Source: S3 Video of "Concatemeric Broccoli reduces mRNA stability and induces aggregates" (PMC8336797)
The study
The authors build tandem arrays of Broccoli, with 4 to 128 dye-binding sites, behind the mCherry coding sequence, and test how these tags perform in transfected cells, stable cell lines and cytomegalovirus infection. Broccoli is an RNA sequence that binds a small, cell-permeable dye (DFHBI or a derivative); the dye is little or not fluorescent when unbound and glows green when bound.

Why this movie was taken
It is part of the assessment of Broccoli for live-cell microscopy, in a set of movies that differ in frame timing. Human 293T cells were transfected with the mCherry-32x Broccoli plasmid and filmed live on a spinning disk microscope. Green should be the Broccoli-dye signal (488 nm channel), but cell autofluorescence also appears in this channel. Single panel; mCherry is not evidently displayed. Frames are consecutive, 100 ms each; 99 frames, with no printed clock. No scale bar; the methods give 130 nm per pixel, so the 1024-pixel field would be about 133 µm wide if not rescaled.

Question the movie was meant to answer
How does the green signal behave over time when cells are imaged continuously, and is it the same across the field?

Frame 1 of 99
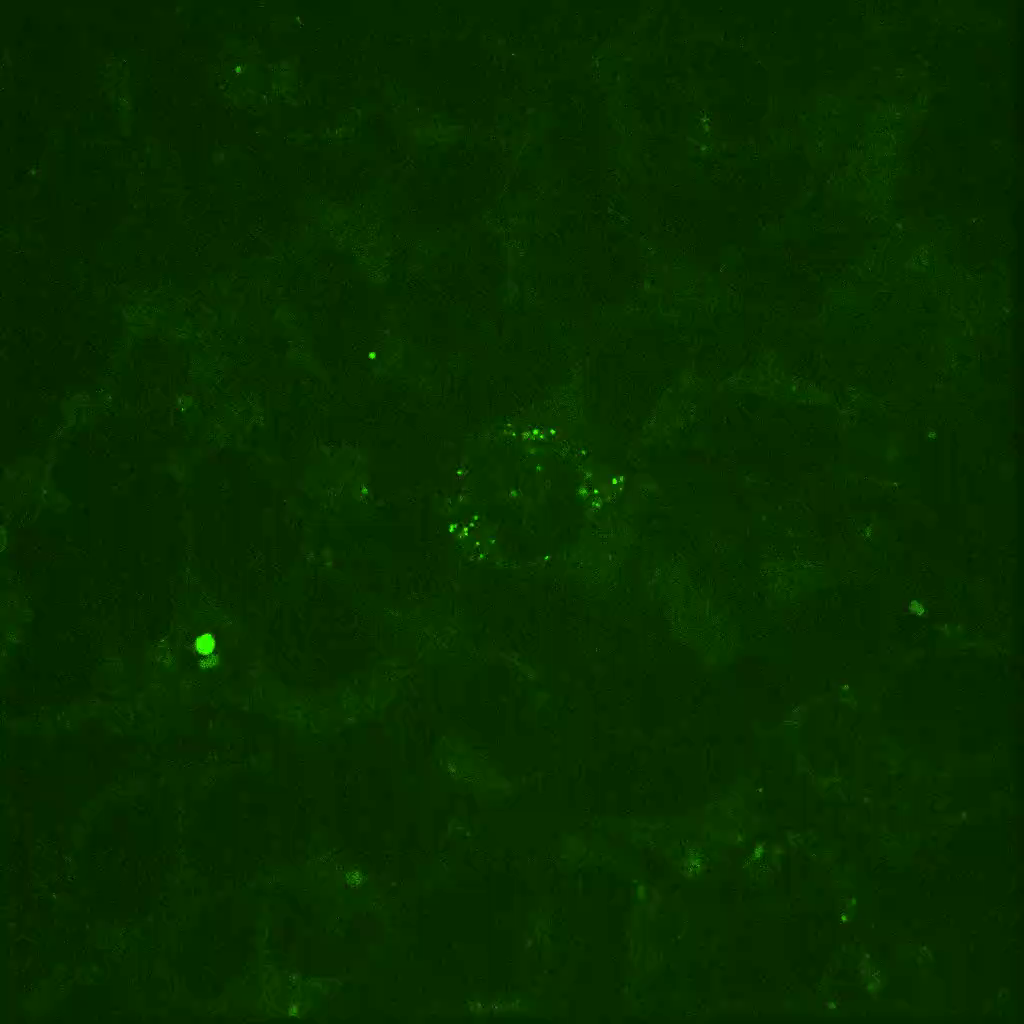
The transfected 293T cells transcribe the plasmid into mRNA that carries the mCherry coding sequence followed by 32 Broccoli dye sites, then export it for translation. Each folded aptamer holds a DFHBI-type dye rigid enough to fluoresce, so one transcript could carry many lit dyes. The complex is reversible: in earlier work, strong light isomerises the bound dye, which dims and leaves, and fresh dye from the cell's pool must replace it. Back-to-back 100 ms exposures leave little time for that exchange, so this movie tests whether the signal lasts. Autofluorescent material should follow its own bleaching course.

At the start, one central cell stands out: a few dozen puncta cluster in patches around a darker, roughly round region, probably its nucleus, with a few lying over it. This suggests mostly perinuclear cytoplasmic particles. They could be tagged mRNA, singly or in clusters, but lysosomes or other autofluorescent granules gather in the same place, and one frame cannot separate them. Neighbouring cells show only faint, diffuse cytoplasm with scattered spots, consistent with uneven transfection or mere background. An isolated body about 2–3 µm wide, far brighter than any punctum, is too large for a single mRNA and is probably debris or an autofluorescent or dye-loaded inclusion.

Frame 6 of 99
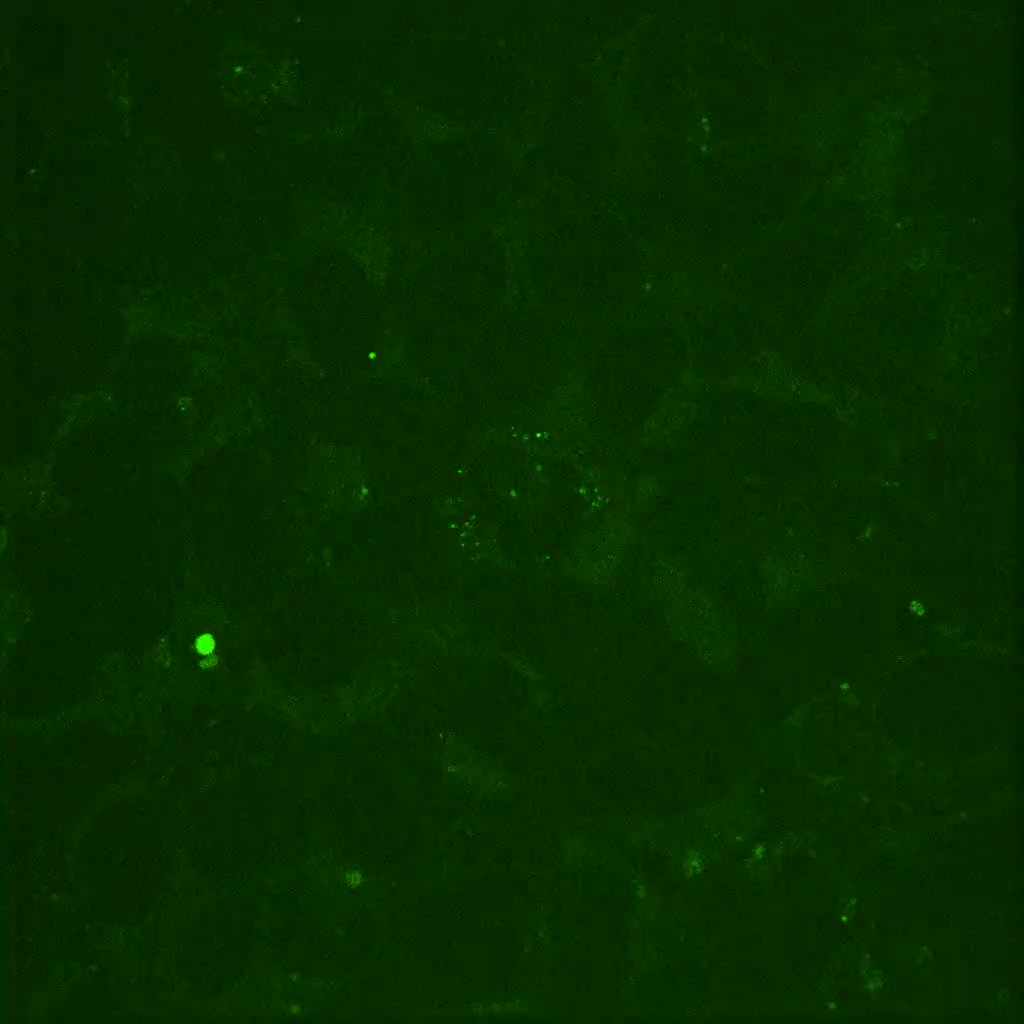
The central cell's puncta are losing lit fluorophore within half a second, far too fast for mRNA decay. They keep on average under a third of their starting signal across the perinuclear patches, and the pair at the cluster's outer edge disappears. The survivors hold their positions to within a few tenths of a micrometre, so transport or a focus shift is unlikely. This fits Broccoli under continuous light: bound dye isomerises and escapes (known for a related aptamer, PMC8016939) faster than fresh dye binds, leaving the RNA present but dark. One-way bleaching of autofluorescent vesicles fits less well: in a companion movie that appears to show this cell just beforehand, one exposure every 7 s left a similar number of puncta lit through more than 4 s of accumulated light. Vesicles that reload with dye remain possible.

The loss is selective. The isolated small spot outside this cell and most spots in neighbouring cells change little, and two softer puncta over the presumed nucleus also persist, so those probably hold a more photostable, autofluorescent material. A few scattered spots in other cells do fade as quickly as the central cell's, so the fast emitter isn't confined to one cell. The large body looks unchanged, though saturation could hide some loss. The puncta probably are large assemblies or vesicles, since freely diffusing single mRNAs would probably have shifted visibly in 0.5 s.

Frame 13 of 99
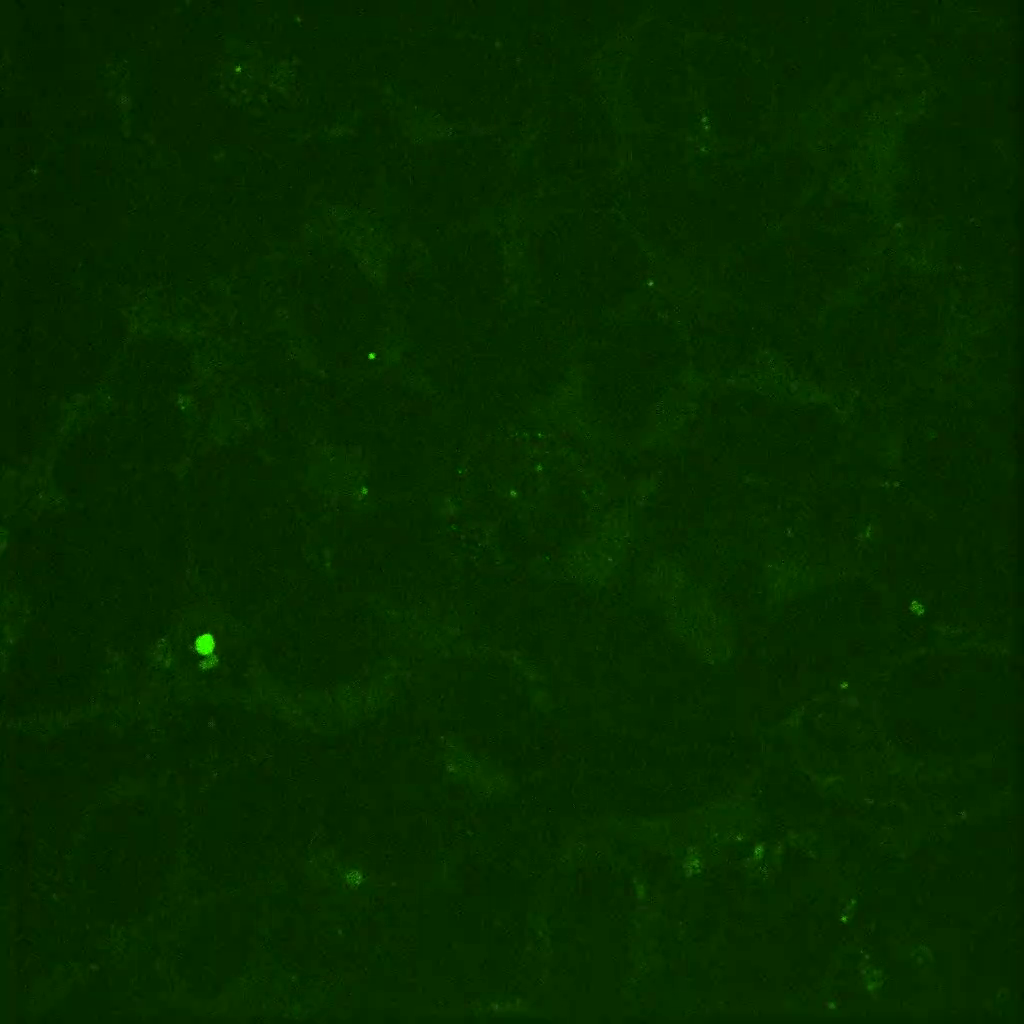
The central cell's perinuclear puncta have now lost nearly all their lit fluorophore, about 1.2 s into continuous exposure, with roughly a tenth of the starting signal left. Most of the loss comes in the first few frames of this interval and then tapers to a faint residue, close to an exponential decay with a time constant of about 0.4 s. One of the brightest puncta fades along with the weak ones and leaves a glimmer in place, as expected if each particle holds many fluorophores going dark independently. If these are Broccoli particles, dye exchange isn't keeping up: none regains its brightness, and the residue may be a balance between light-driven loss and slow rebinding, or simply unfinished loss. The RNA itself could still be intact.

The two softer puncta over the presumed nucleus now outlast their neighbours, as do the isolated spot and most granules in other cells, while the few scattered fast spots elsewhere are nearly gone too. The same cell therefore seems to contain two kinds of emitter, the persistent one probably autofluorescent. The diffuse cytoplasm also barely changes, so it is probably mostly background rather than dispersed tagged mRNA.

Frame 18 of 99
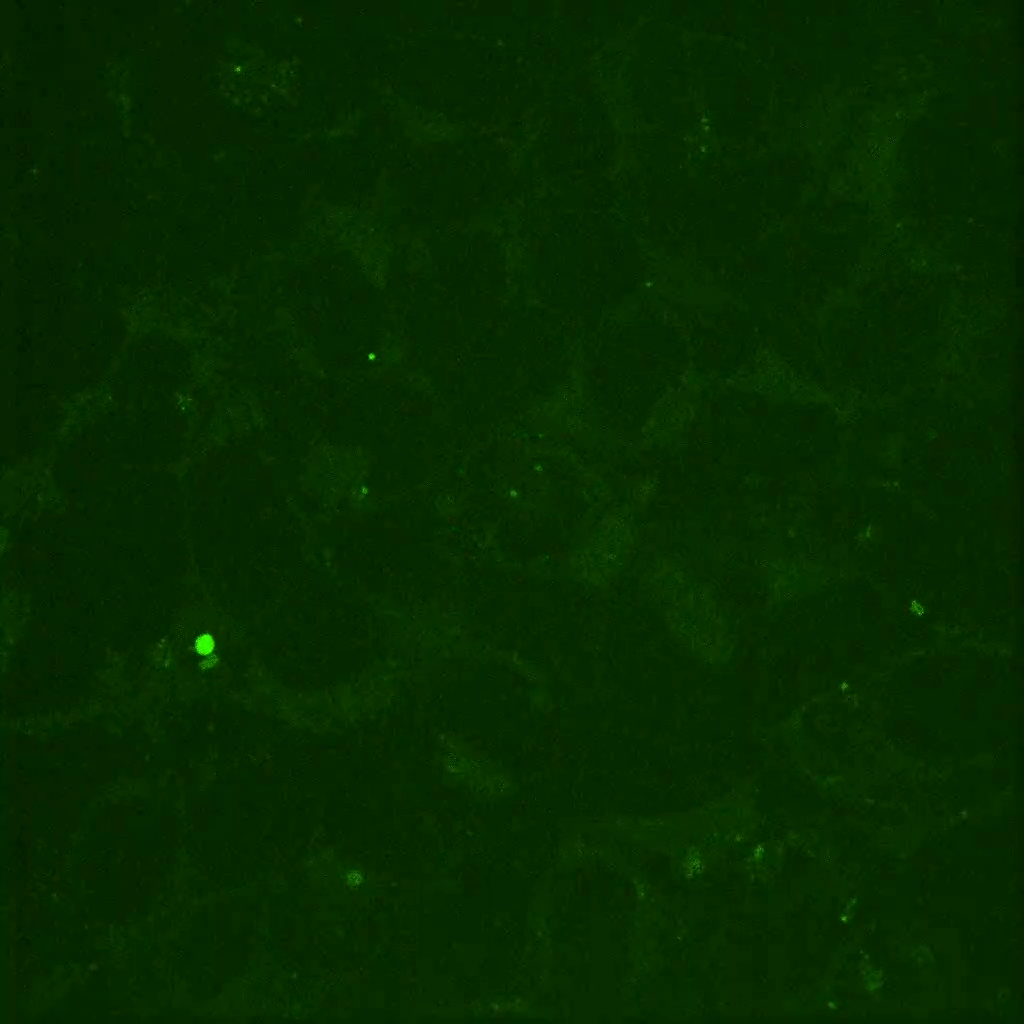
The central cell's fast-fading puncta are now almost dark at about 1.7 s. The faint row along the upper edge of the presumed nucleus and the scattered remnants below it sink close to background over the first two or three frames, and the rest barely changes. Because the residue kept shrinking, much of it was probably unfinished loss. If dye is rebinding Broccoli, the balance under this light lies near or below what the camera detects. The darkness still says nothing about whether the RNA remains.

The two softer puncta over the nucleus hold their place and most of their brightness, which strengthens the case for a second, more photostable emitter, probably autofluorescent. The isolated spot outside the cell weakens slowly, to about three quarters of its starting signal. One small spot in a neighbouring cell, up and to the right of the central cell, peaks and then falls back while shifting about 0.4 µm. It had brightened several-fold since the first exposure, which bleaching cannot do, so this is probably a granule passing through focus. The diffuse cytoplasm stays steady.

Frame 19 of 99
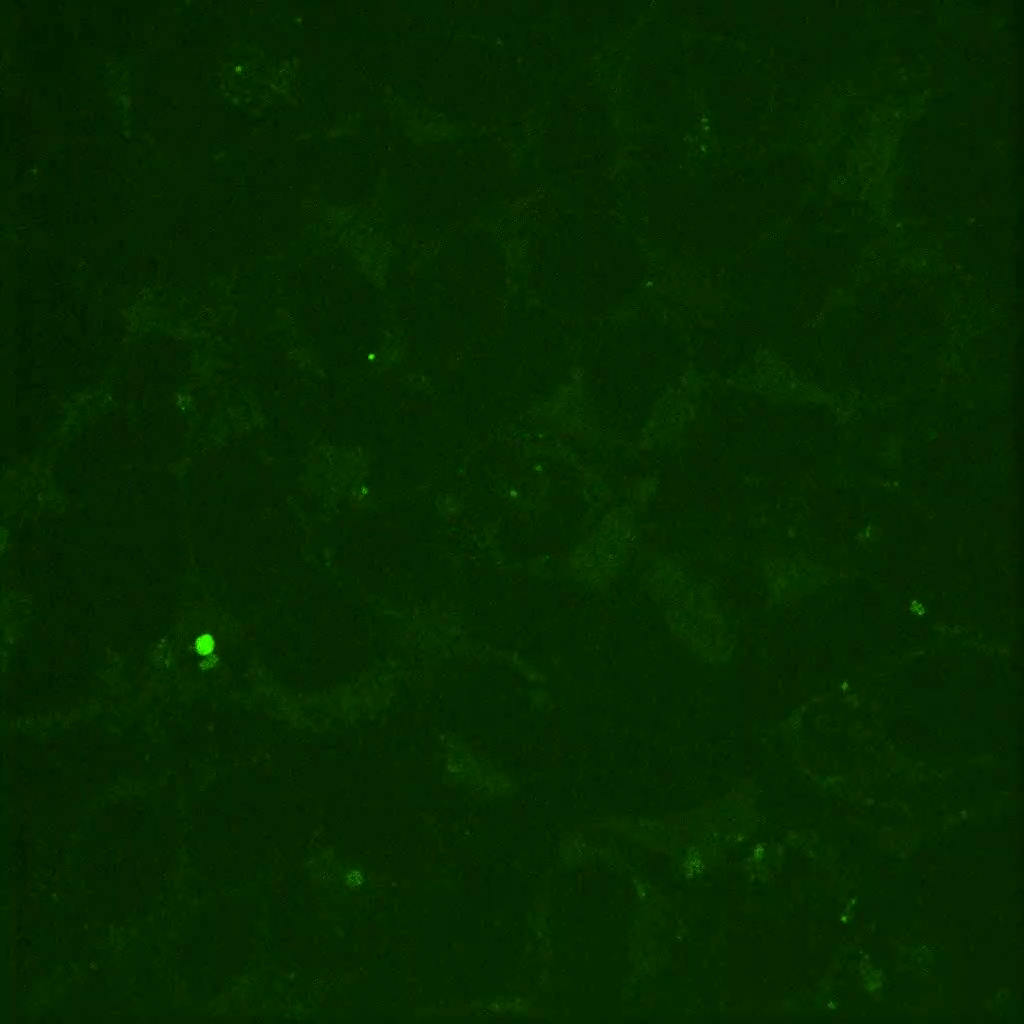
The cells show no visible biological change over this 100 ms step, about 1.8 s into continuous exposure. The central cell's fast-fading puncta stay near background and none relights, so any fresh dye binding to Broccoli remains too little to detect. One exposure is a weak test of that, because rebinding may need longer or a pause in the light.

The two softer puncta over the presumed nucleus, the isolated spot outside the cell and the granules in neighbouring cells keep their places and roughly their brightness, which fits the slower-bleaching, probably autofluorescent population. The faint cytoplasm differs only in fine texture, which video compression can produce, so it gives no evidence of RNA moving or dye redistributing.

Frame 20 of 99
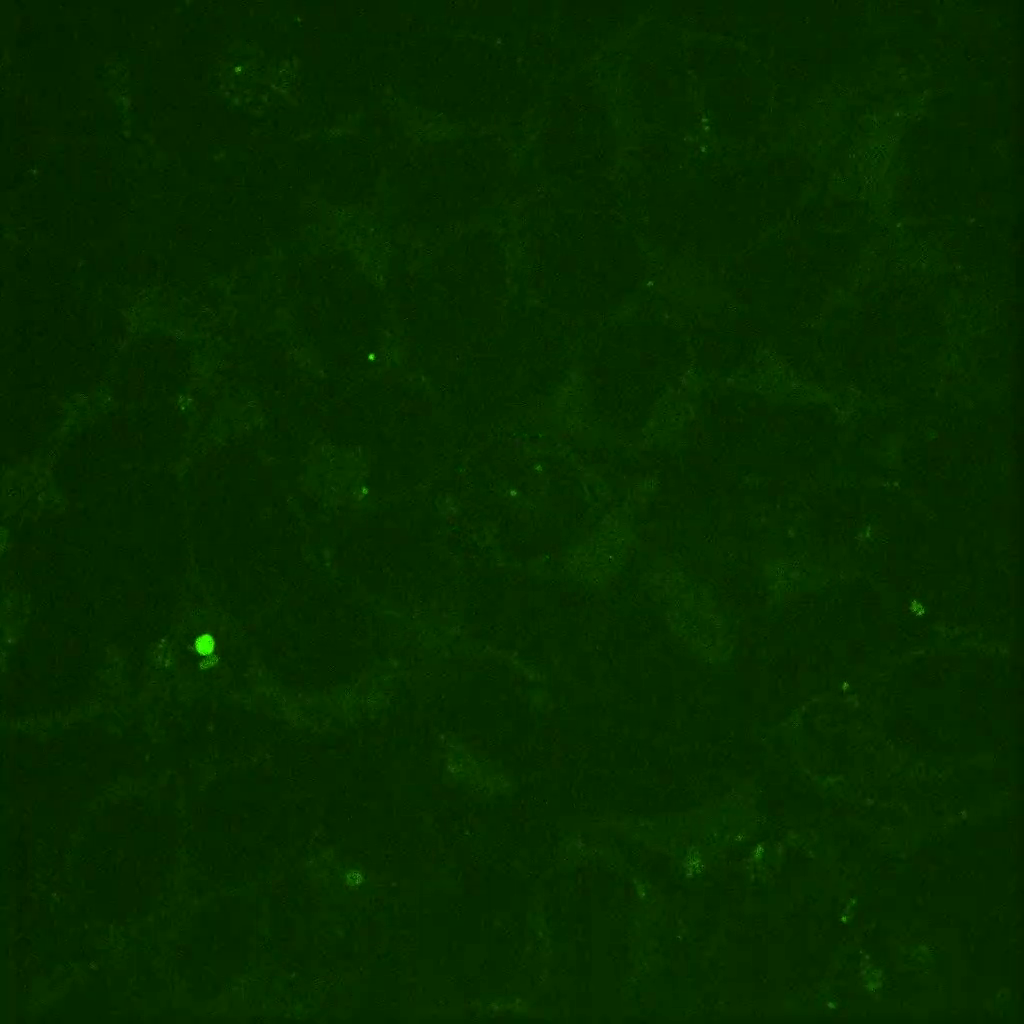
The cells again show no clear biological change over this 100 ms step, about 1.9 s into continuous exposure. The central cell's fast-fading puncta stay near background with no convincing relighting, so two successive steps now give no sign that dye rebinding to Broccoli outpaces light-driven loss. That is still a short test, and it cannot tell dark but intact RNA from bleached vesicles.

The two softer puncta over the presumed nucleus persist, as do the isolated spot and the granule clusters in the cells toward the lower right. These clusters keep their places and irregular outlines, as lysosome-like autofluorescent bodies probably would, although 100 ms is too brief to rule out slow transport. The faint cytoplasm looks slightly smoother in patches, which compression can produce, so it is not evidence that diffuse tagged mRNA is losing dye.

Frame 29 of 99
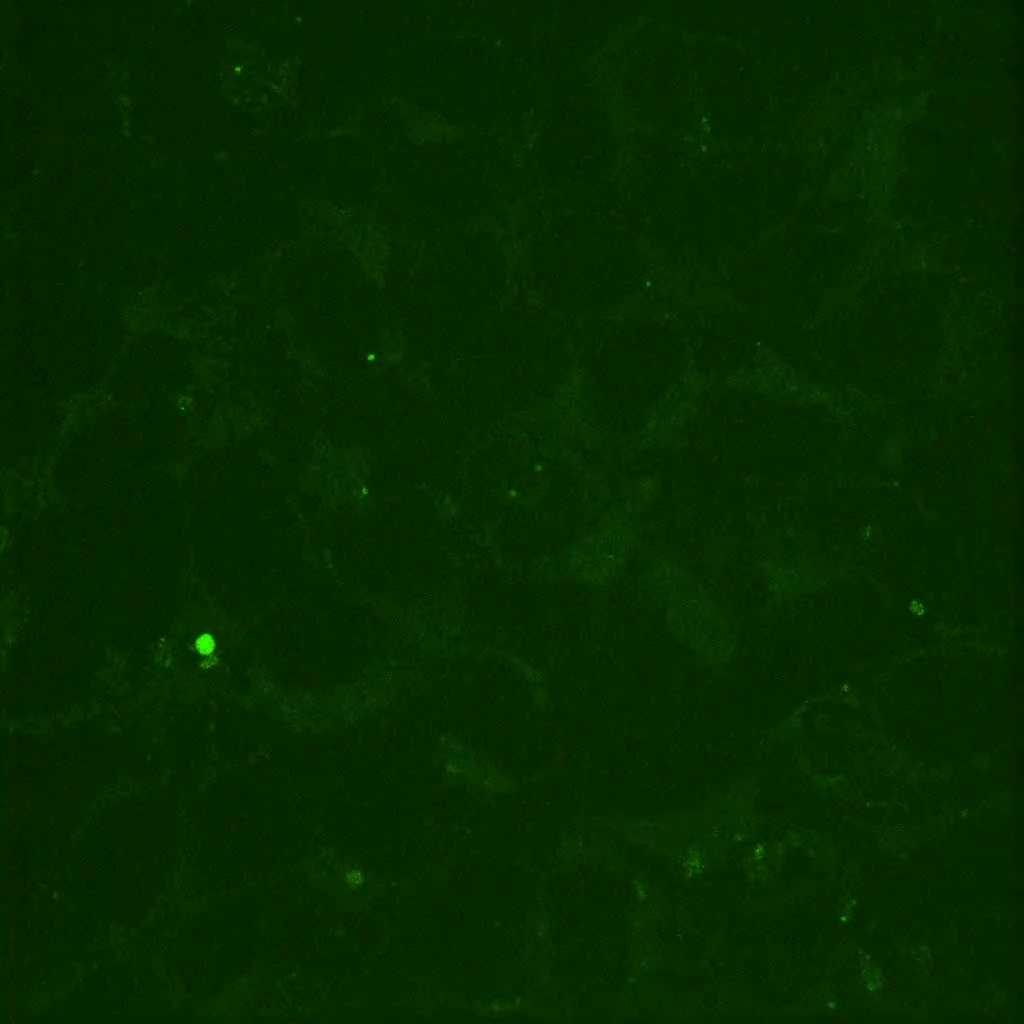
The longer-lived emitters are now probably losing fluorescence slowly, while the central cell's fast-fading puncta stay dark at about 2.8 s. None of those puncta relights over 0.9 s, a better test than the earlier single steps. If they carry Broccoli, dye rebinding on this timescale doesn't restore detectable signal under continuous light. Slower exchange, or recovery in darkness, remains possible, and RNA loss cannot be inferred.

The isolated spot outside the cell weakens most clearly, to a little under 60% of its starting signal. The lower of the two softer puncta over the presumed nucleus also weakens by about a tenth, as do the spot just left of the central cell and some small granules toward the lower right, while the upper soft punctum holds. The losses are uneven, so compression and small focus changes may contribute. They still fit a second population that bleaches far more slowly, probably autofluorescent granules, though protected or densely dye-loaded material could behave alike. The large body remains bright, and the diffuse cytoplasm shows no consistent decline.

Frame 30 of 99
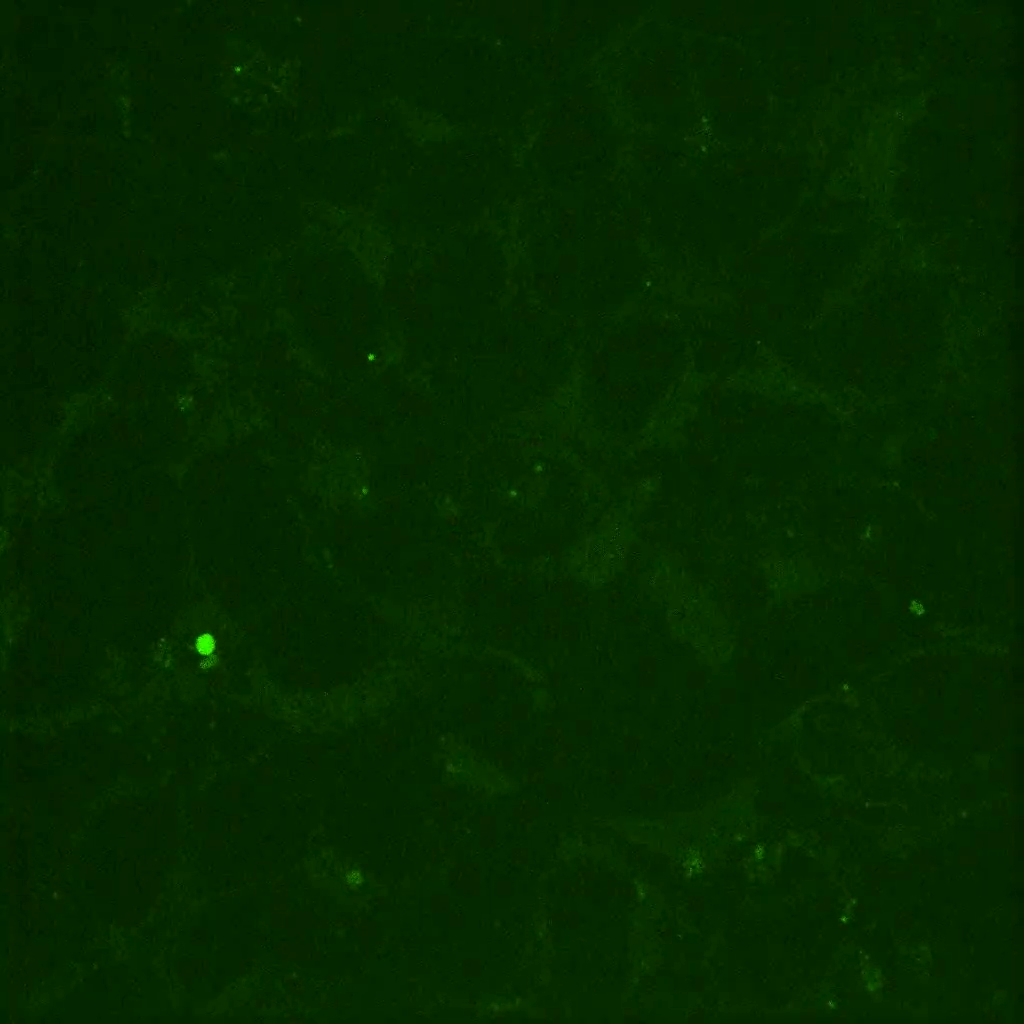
The cells show no clear biological change over this 100 ms step, about 2.9 s into continuous exposure. The central cell's fast-fading puncta stay dark, so there is still no detectable dye rebinding to Broccoli, if Broccoli is what they carried.

The two softer puncta over the presumed nucleus, the isolated spot and the granule clusters in the cells toward the lower right keep their places without a consistent further loss. This fits a more photostable, probably autofluorescent population. Several of these emitters rise or fall by up to about a tenth in this single step, probably through compression. Dimming of that size is therefore not proof of bleaching until it lasts over a longer interval. The cytoplasm looks slightly more patchy in several cells at once, which also points to compression rather than dye or RNA redistributing.

